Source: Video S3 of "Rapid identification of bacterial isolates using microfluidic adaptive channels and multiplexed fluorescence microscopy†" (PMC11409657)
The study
The authors build two-layer PDMS-on-glass devices in which a pressurised control layer presses down the ceiling of a flow channel. Pressure from the infused sample lifts the ceiling slightly, leaving a very shallow zone they call the capture region. Bacteria suspended in buffer are flowed through it and watched under a microscope with a 100x objective.

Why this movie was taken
It appears to be an example of a run without the chitosan coating normally put on the glass to hold cells. Single greyscale panel, apparently transmitted light, with no marker colours. The cells are probably fixed E. coli (rod-shaped); species, strain and cell density are not stated for this file. The paper says the capture region boundary can be seen in bright field, but no label marks it here. Scale bar 10 µm. No clock is printed; frame interval, flow direction and pressure settings are not given.

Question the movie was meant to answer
How do bacteria move and where are they found over time in the uncoated channel, and does the visible channel outline change?

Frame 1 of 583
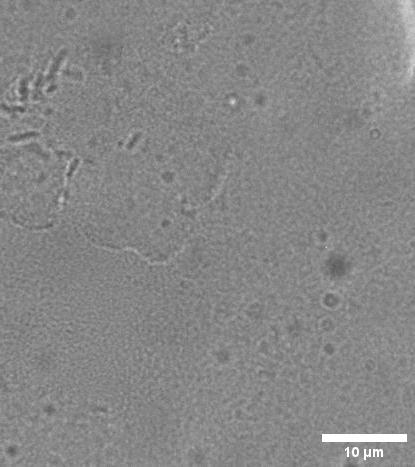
Rod-shaped bacteria, probably fixed E. coli, are confined here between bare glass and a flexible PDMS ceiling. Fixed cells cannot swim or grow, so any travel should come from flow, Brownian jostling or a moving ceiling. Control pressure pushes the ceiling down and sample pressure lifts it slightly; where the gap approaches a cell's width of about 1 µm, a rod should wedge or be forced to lie flat. The chitosan normally used is a polycation that binds the negatively charged bacterial envelope. Without it, mechanical confinement and weak nonspecific adhesion are left to hold cells, and the run tests how well they do so.

At the start, a loose group of rods, roughly 2–4 µm long, sits at the left, with a few separate cells nearby. Most lie lengthwise in the focal plane, as expected in a shallow gap, and one rests along a thin, irregular contour. That contour and the larger lobed line beyond it probably mark where the ceiling meets or nearly meets the glass, though a trapped fluid edge or residue could look similar. Clear rods are absent from most of the area beyond these lines, which fits cells being excluded there or simply not having arrived. A single frame cannot show whether any cell is held or drifting.

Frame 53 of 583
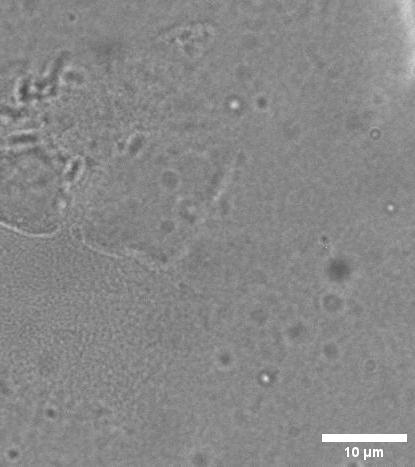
The bacteria are being held, even without chitosan. The grouped rods, the separate rod and the one resting on the inner contour keep their places and angles, apart from a shift of about 0.4 µm that specks outside the contours share and that is probably stage drift. Free rods this size should jitter and rotate, so these are probably wedged under the ceiling or weakly stuck to a surface. Near-zero flow alone would not stop that jostling.

The boundary hardly moves. The lower edge of the inner contour shifts only about 0.2 µm more than the shared drift, and the lobed line follows the specks. A difference that small, in an edge whose halo is widening as focus changes, does not show the ceiling lifting. The rods' broader halos and newly bright specks also point to changing focus, so they are not evidence of cell change or arrival. No rod enters or leaves, and none crosses the field.

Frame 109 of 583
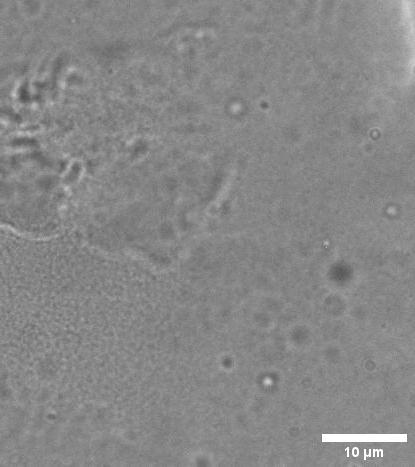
The bacteria remain held and none is being delivered yet. The grouped rods, the rod on the inner contour and the isolated rod keep their angles and relative places. Their shift of about 0.2–0.4 µm is gradual and shared with specks far outside the contour, so it is probably sample drift rather than flow carrying cells. No rod leaves, arrives or crosses the field, and none visibly rocks about an attached end, so they are probably pinned along much of their length by the ceiling or weak surface contact. These frames cannot separate those two.

The lobed line moves by the same amount as the specks and the inner contour by at most a quarter of a micrometre more, so no real change in the channel outline is shown. The isolated rod and parts of the lobed line fade progressively, most simply through defocus, so their loss of contrast shows neither lysis nor release.

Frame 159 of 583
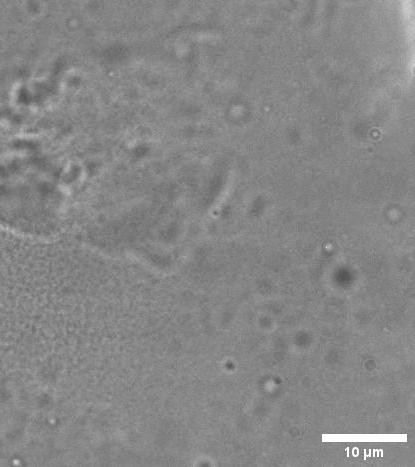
Flow now starts to deliver bacteria, while the cells already in place stay held. A dark rod enters from the side where the grouped rods lie and runs across the open area between the contours and the lower boundary at about 4 µm per frame. It accelerates into a faint streak, and by frame 152 a blurred, roughly 2 µm body sits just outside the lobed line, where the streak was heading. Fixed cells cannot swim, so current through the channel must carry it. This fits a bacterium swept along until the gap narrows to about its own width and stops it. It then creeps slightly further outward, as a cell pushed into a tapering gap would.

A second rod follows at the end of the interval along the lower side, at about 2 µm per frame, and a streak about 15 µm long within one frame shows a faster passage between. Flow is therefore directed outward past the grouped rods, and the area beyond the lobed line is accessible to cells, which weakens my first idea that they are excluded there.

The grouped rods, the contour rod and the isolated rod share only the slow sample drift, so a current able to carry free cells does not dislodge them. Their rounder, blurrier look is gradual defocus rather than tilting or a change of shape.

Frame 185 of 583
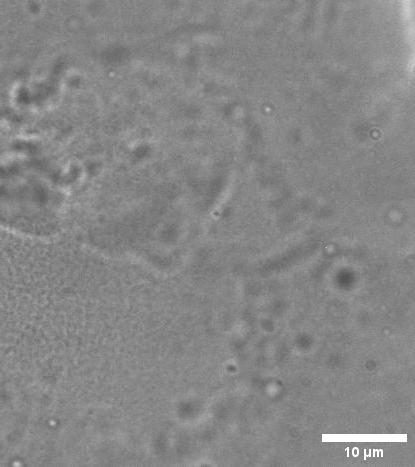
Bacteria are now collecting along an arc outside the lobed line, and the arc is built by arrivals. The slower rod keeps moving along the lower side and comes to rest near the boundary by frame 164. Fast cells appear as long streaks running outward across the open area, and at the end of one, two new blurred bodies are in place by frame 161. More bodies join abruptly, each usually between one frame and the next, until an irregular, nearly continuous band about 30 µm long follows the boundary. This is what a narrowing gap should do, acting as a sieve where the ceiling comes down to about a cell's width.

The band then rearranges and thickens, and the first body to stop has crept about 2 µm further outward. Flow pressing cells deeper into a tapering gap would explain both. A dark streak 7–8 µm long forms at the outer side; it may be several cells in a line, or an edge of ceiling or fluid that they outline.

The grouped rods, the contour rod and the lobed line barely move, so drift or refocusing cannot explain the additions. Rods that stay inside this current must be wedged or stuck more firmly than the cells being carried past.

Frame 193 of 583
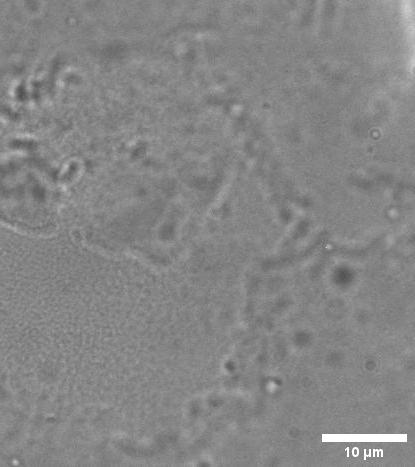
Bacteria keep arriving at the boundary, and a passage through it is becoming outlined. In frame 188 a sharp rod about 3 µm long lies beside the grouped rods for a single frame and is gone in the next, so cells still pass close to the held group without staying. Outside, two blurred bodies and then a third, each about 1–2 µm across, appear in sequence and hold their places, as cells stopped one after another would.

The dark streak keeps its inner end and lengthens past a speck into a bent line about 15 µm long, while a second dark band appears further out, facing it. Together they look like the two sides of a corridor leading outward through the narrow rim. Rows of stopped cells or folds in the ceiling could both draw such lines.

The grouped rods and the rod at the inner contour remain held. The whole field sharpens in steps, so focus has shifted; refocusing changes contrast everywhere at once and cannot place single bodies one after another.

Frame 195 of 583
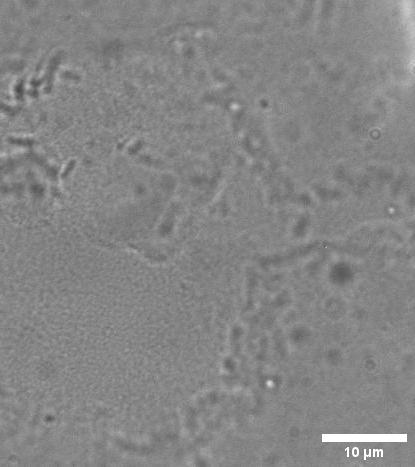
The bacteria are still held, and refocusing now makes their shapes clearer. The rod at the inner contour sharpens from a ring-like blur into a narrow rod about 2.5 µm long in nearly the same place, so its earlier rounding was defocus, not tilting or swelling. The grouped rods sharpen too, and the isolated rod resolves into a short rod with a smaller body at one end. Coming into focus together suggests that they lie flat at similar depth, as wedging or surface contact would produce.

Much of the inner contour fades as they sharpen, its left part first turning thin and dark. A transparent edge loses contrast near focus, so this need not mean the boundary has opened.

Outside, bodies along the far side of the corridor extend several micrometres further inward within two frames, which probably means that cells stopped downstream are backing up toward the rods. The bent line keeps its inner half while its outer half weakens, and one of the paired bodies fades while its neighbour stays. The change of focus could alter that contrast, so neither shows cells being released.

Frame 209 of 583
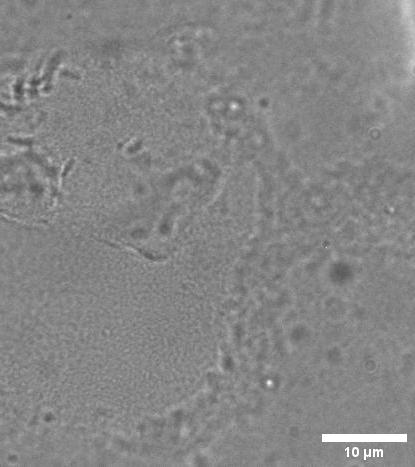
The corridor through the outer boundary is filling with closely packed bodies, from its far end back toward the held rods. A mottled front advances inward along it by about 10 µm in six frames. As it reaches the two parallel, rod-sized bodies and the inner half of the bent line, they shift, lose contrast and merge into the mottling. Cells are carried outward, so a jam that grows inward is growing upstream, as it should when each newcomer stops against those already stuck. The separate cells therefore seem to be incorporated rather than released, although crowding hides their outlines.

Bodies also lodge nearer the held rods. A dark curved band several micrometres long, inside the lobed line, is put together over a few frames from pieces about the size of a short rod, so it is more likely several bacteria than a crease. Along the inner edge of the pile, a rod about 4–5 µm long appears in frame 201 and is rearranged within a few frames.

The grouped rods, the rod beside the inner contour and the isolated rod keep their places and angles and stay sharp, so refocusing does not explain these additions. The new cells load the rim without dislodging the first ones.

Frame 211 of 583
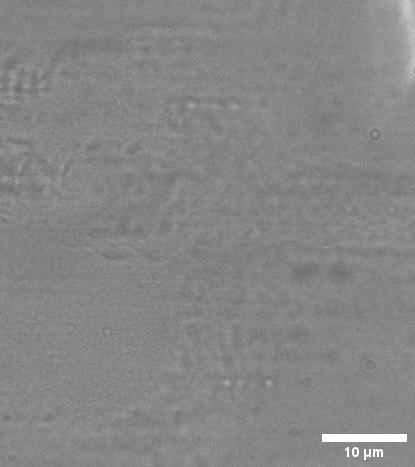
The bacteria have not visibly come loose; they are being moved together with the surfaces that hold them. After one nearly unchanged frame, the isolated rod with its small neighbour, the rod beside the inner contour and parts of the group each appear as two faint copies about 5 µm apart, at roughly the same angles. Bright points and blurred bodies in the outer area double in the same direction by a similar distance. This fits the whole device jumping sideways during a single exposure, probably a stage movement. Flow would not carry wedged cells, contour lines and distant points together, and fixed cells cannot swim.

The copies therefore show neither division nor newly arrived cells, and the faded contours do not show the gap opening. Several small rings stay single, so they probably lie in the optics and cannot serve as a reference for sample movement. Whether every rod stayed attached cannot be judged from this blurred frame.

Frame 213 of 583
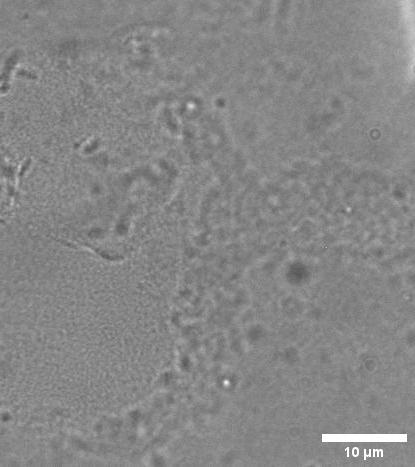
The bacteria have come through the jump still held. The doubled copies resolve into one field: the isolated rod with its small neighbour, the slanted rod from the inner contour and the angled rods in the group reappear at the same angles and spacing as one of the two earlier copies. Bright points in the outer area do likewise while the rings stay put, which confirms a movement of the whole sample. Holding orientation through such a jolt fits wedging or surface contact along the cell length. Part of the group now lies at or beyond the edge of view, so missing rods there would not show release.

Beyond the rods, the pile that built up at the rim is now a broad belt of roughly 1 µm mottling with a fairly abrupt inner border, and it came through the jolt too. Its bodies are probably crowded bacteria, since rod-sized bodies were carried to this place and stopped, although most spots are too close together to show rod outlines. The smoother area inside the border is the open part that those cells crossed. The contour reappears in part, so its earlier fading was mainly motion blur.

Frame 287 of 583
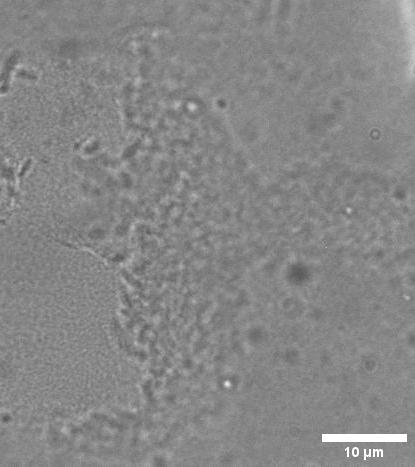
Bacteria keep jamming on the inner side of the pile, so its border grows inward, against the flow, toward the held rods. It moves about 7 µm along its lower part and less near the top. The advance is made of abrupt local additions, most of them over within a frame or two, and none occurs deep in the belt or in the area outside it. A cell could hardly reach the inner face through that packed belt, so newcomers must come across the open area. In frame 235 a rod about 3 µm long lies there for one frame, and in the next a curved streak leads from its place to a new body at the border.

Bodies at the border rearrange for a while and then become fixed as others cover them. The belt just behind slides outward by a fraction of a micrometre, up to about 0.8 µm, while points further out move less. Flow squeezing a loose pile against the narrow rim would compact it this way; a ceiling lifting to expose new area would not need to.

The isolated rod and the visible grouped rods keep their places. The dark curved band is partly gone before the front reaches it: bodies in that pocket leave around frame 234 and streaks lead from them to the border, so cells lodged there more loosely can be swept on.

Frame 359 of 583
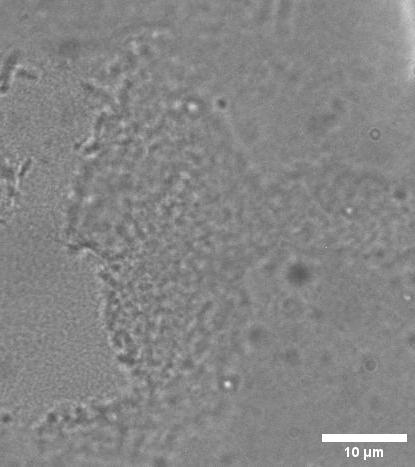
The pile of bacteria keeps growing upstream, now fastest in the pocket between the isolated rod and the inner contour. Its border gains up to about 7 µm there, much of it in one burst around frame 328, when a patch several micrometres across fills within two or three frames. Several cells arriving together, or a loose cluster collapsing into the pocket, would explain a step that large. The lower part, which led before, gains only about 2 µm, so the flow is probably being diverted as some routes clog and others stay open.

Bodies at the leading edge are added and rearranged between frames, whereas those behind, including a slanted streak, keep their places apart from a slight outward creep. That fits cells settling and then being buried by later ones. Single bodies are seldom followed right up to the edge in this interval, probably because they cross faster than the frames can show.

The isolated rod stays put as the pile reaches it, and the visible grouped rods keep their angles ahead of it. Contact with the pile has therefore not visibly dislodged these cells, even without chitosan.

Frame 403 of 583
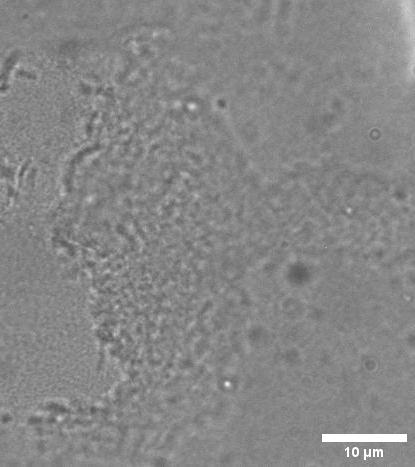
A new bacterium probably docks beside one of the held rods while the pile keeps growing. In frame 363 a body about 2 µm long appears from one frame to the next, parallel to the angled rod and close against it, and it stays. A diffraction fringe or focus change would not begin so abruptly while the rod itself looks the same. Cells can thus stop in the open area too, where a rod already fixed may act as an obstacle or prop up the ceiling beside it.

The pile's border now creeps inward fairly evenly: the lower part gains about 1–2 µm and the tip by the inner contour up to 2 µm. Bodies at its edge keep being added and rearranged, while those deeper in largely persist.

Late in the interval a smooth curved band about 6 µm long forms on the pocket's upper border. Most of it, some 4–5 µm, arrives within two frames and lines up with a short body already there, so two or more rods end to end are likelier than a single cell or a slowly spreading fold. The isolated rod can no longer be separated from these bodies, so I cannot say the pile left it undisturbed. The grouped rods ahead remain held.

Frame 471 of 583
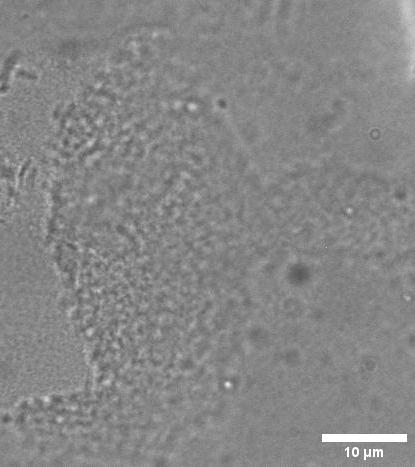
Bacteria continue to pack onto the pile, and the curved band is broken up as they do. Around frame 405 bodies land beside its free limb, which can no longer be made out, while its other end stays as a short slanted body. A chain of separate rods could come apart like this, with one part covered or displaced and the other left in place.

Densely packed bodies about 1 µm across then fill and extend beyond it. The border above gains about 3 µm and the lower border about 2 µm, while the tip between them moves little, so the front straightens. A projecting tip probably deflects cells into the hollows on either side, which then fill faster. The lower contour thickens with small bodies along its length too, so the pile also grows inward from that side.

The slanted streak behind the front keeps its place apart from the slight outward creep of the whole belt. The isolated rod cannot be told apart from its neighbours. The angled rod and its new parallel companion stay held, with the front now about 2–3 µm away.

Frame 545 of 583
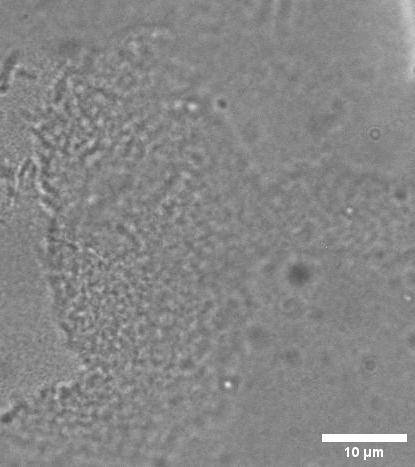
The pile of bacteria has now closed to about 1 µm or less from the grouped rods, and still no release is visible. The angled rod there and the two rods further along keep their places and angles to within about 0.1 µm, so wedging or surface contact continues to hold these cells.

Bodies are still added one or a few at a time. The upper front gains about 2 µm and the lower front 2–3 µm, while the tip between them moves about 1 µm. The sharp corner where the lower front meets the lower contour fills in and becomes oblique, and that contour moves inward too. Cells lodging on both sides of a corner would round it off in this way.

In frame 533 a streak about 4 µm long, horizontal beside the far rods of the group, appears and then gives way within two frames to new bodies at the upper border. It is probably a rod passing the held cells and joining the pile. By the end, slanted bodies 2–3 µm long line the edge beside the grouped rods, about the length of single cells. Edge bodies still shift between frames, so the newest layer is looser than those beneath.

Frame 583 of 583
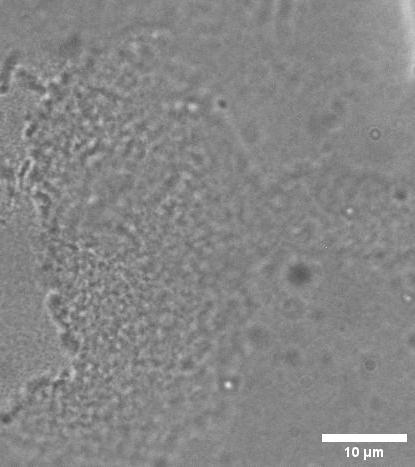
The pile grows more slowly, and the grouped rods remain held to the end. The upper border gains about 1–2 µm and comes up against the end of a rod further along the group. The lower front swells into a rounded lobe that gains at most 1 µm; the lobe appears in steps over a few frames around frame 556 and then stays. The lower contour gains 1–2 µm, while the tip barely moves. The area newly covered per frame falls to roughly half of what it was just before, as expected if the clogged rim lets less fluid through or fewer cells arrive.

The lobe has a smooth rim several micrometres long, and the slanted bodies beside the group have changed shape or been covered. A smooth outline alone could suit a ceiling or liquid edge, but its stepwise assembly matches the earlier arrivals, so packed bacteria remain the better reading.

Over the movie, bacteria were carried outward past the held rods, stopped at a narrow rim and piled up back toward them. The rods that can be followed never visibly come loose, so confinement or weak adhesion probably suffices to hold those few cells without chitosan. The moving border is mainly the pile growing; the frames do not show that the channel walls themselves moved.

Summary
Bacteria here lie between bare glass and a flexible PDMS ceiling, and the current carries free cells outward past a few that are held. From frame 1 to about 146, flat-lying rods stay in place apart from shared sample drift, and nothing arrives. From frame 147 single rods enter from the side of the held group, cross the open area at about 2–4 µm per frame or faster, and stop near or just beyond the lobed contour. By frame 185 stopped bodies form an arc about 30 µm long, and by frame 209 a corridor beyond it has filled from its far end inward. At frame 211 the whole sample jumps about 5 µm sideways, and by frame 213 the visible rods reappear in the same arrangement. From then to frame 583 the pile grows inward, against the flow, in abrupt local steps on its inner face, covering roughly 850 µm² more. Its packed belt slides slightly outward, as if compacted. The isolated rod is lost among these bodies by frame 403. The rods still traceable stay held. Only frame numbers are available, so speeds in real time are unknown.

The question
The movie answers most of it. Bacteria move outward with the flow: rods were followed in frames 147–152 and 157–164, and others pass as single-frame rods or streaks (frames 159, 188, 235). They are found as a few fixed rods beside the inner contour, which do not visibly move relative to the sample, and as a growing pile where the gap presumably narrows. Free cells slide past the fixed ones, so without chitosan most stop at the rim or against other cells; one probably docks beside a held rod in frame 363. The visible outline changes mainly because this pile grows; up to frame 159 the contours themselves move no more than about 0.2–0.3 µm beyond drift, and no wall movement is shown later. The crowded spots rarely show rod outlines, so their identity rests on the arrivals that built the pile. The doubled images in frame 211 come from sample motion. Without a coated run of the same kind, the movie cannot show how much chitosan would add.

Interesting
First, the pile grows upstream while its belt moves outward by up to about 0.8 µm (frames 240–300), which looks like a filter cake compacting under flow. In another microfilter, E. coli alone instead formed streamers downstream (PMC4980593), so the shallow, tapering ceiling may favour jamming. I am fairly confident of the growth, less so of the compaction. Reversing the flow, or tracking stained cells at a higher frame rate, would test it.

Second, the rod from the inner contour, later the angled rod beside the front, keeps its place from frame 1 to frame 583 while free cells pass. Elsewhere, growing E. coli did not adhere to uncoated glass (PMC6703423), which favours wedging, although fixed cells may be stickier. Lifting the ceiling fully under flow would distinguish adhesion from wedging.

Third, a body docks parallel to that rod in frame 363 and stays. Trapped cells might prop up the ceiling or shelter a neighbour from the flow. This is speculative. Interference reflection microscopy of gap height, with and without cells or 1 µm beads, would test it.

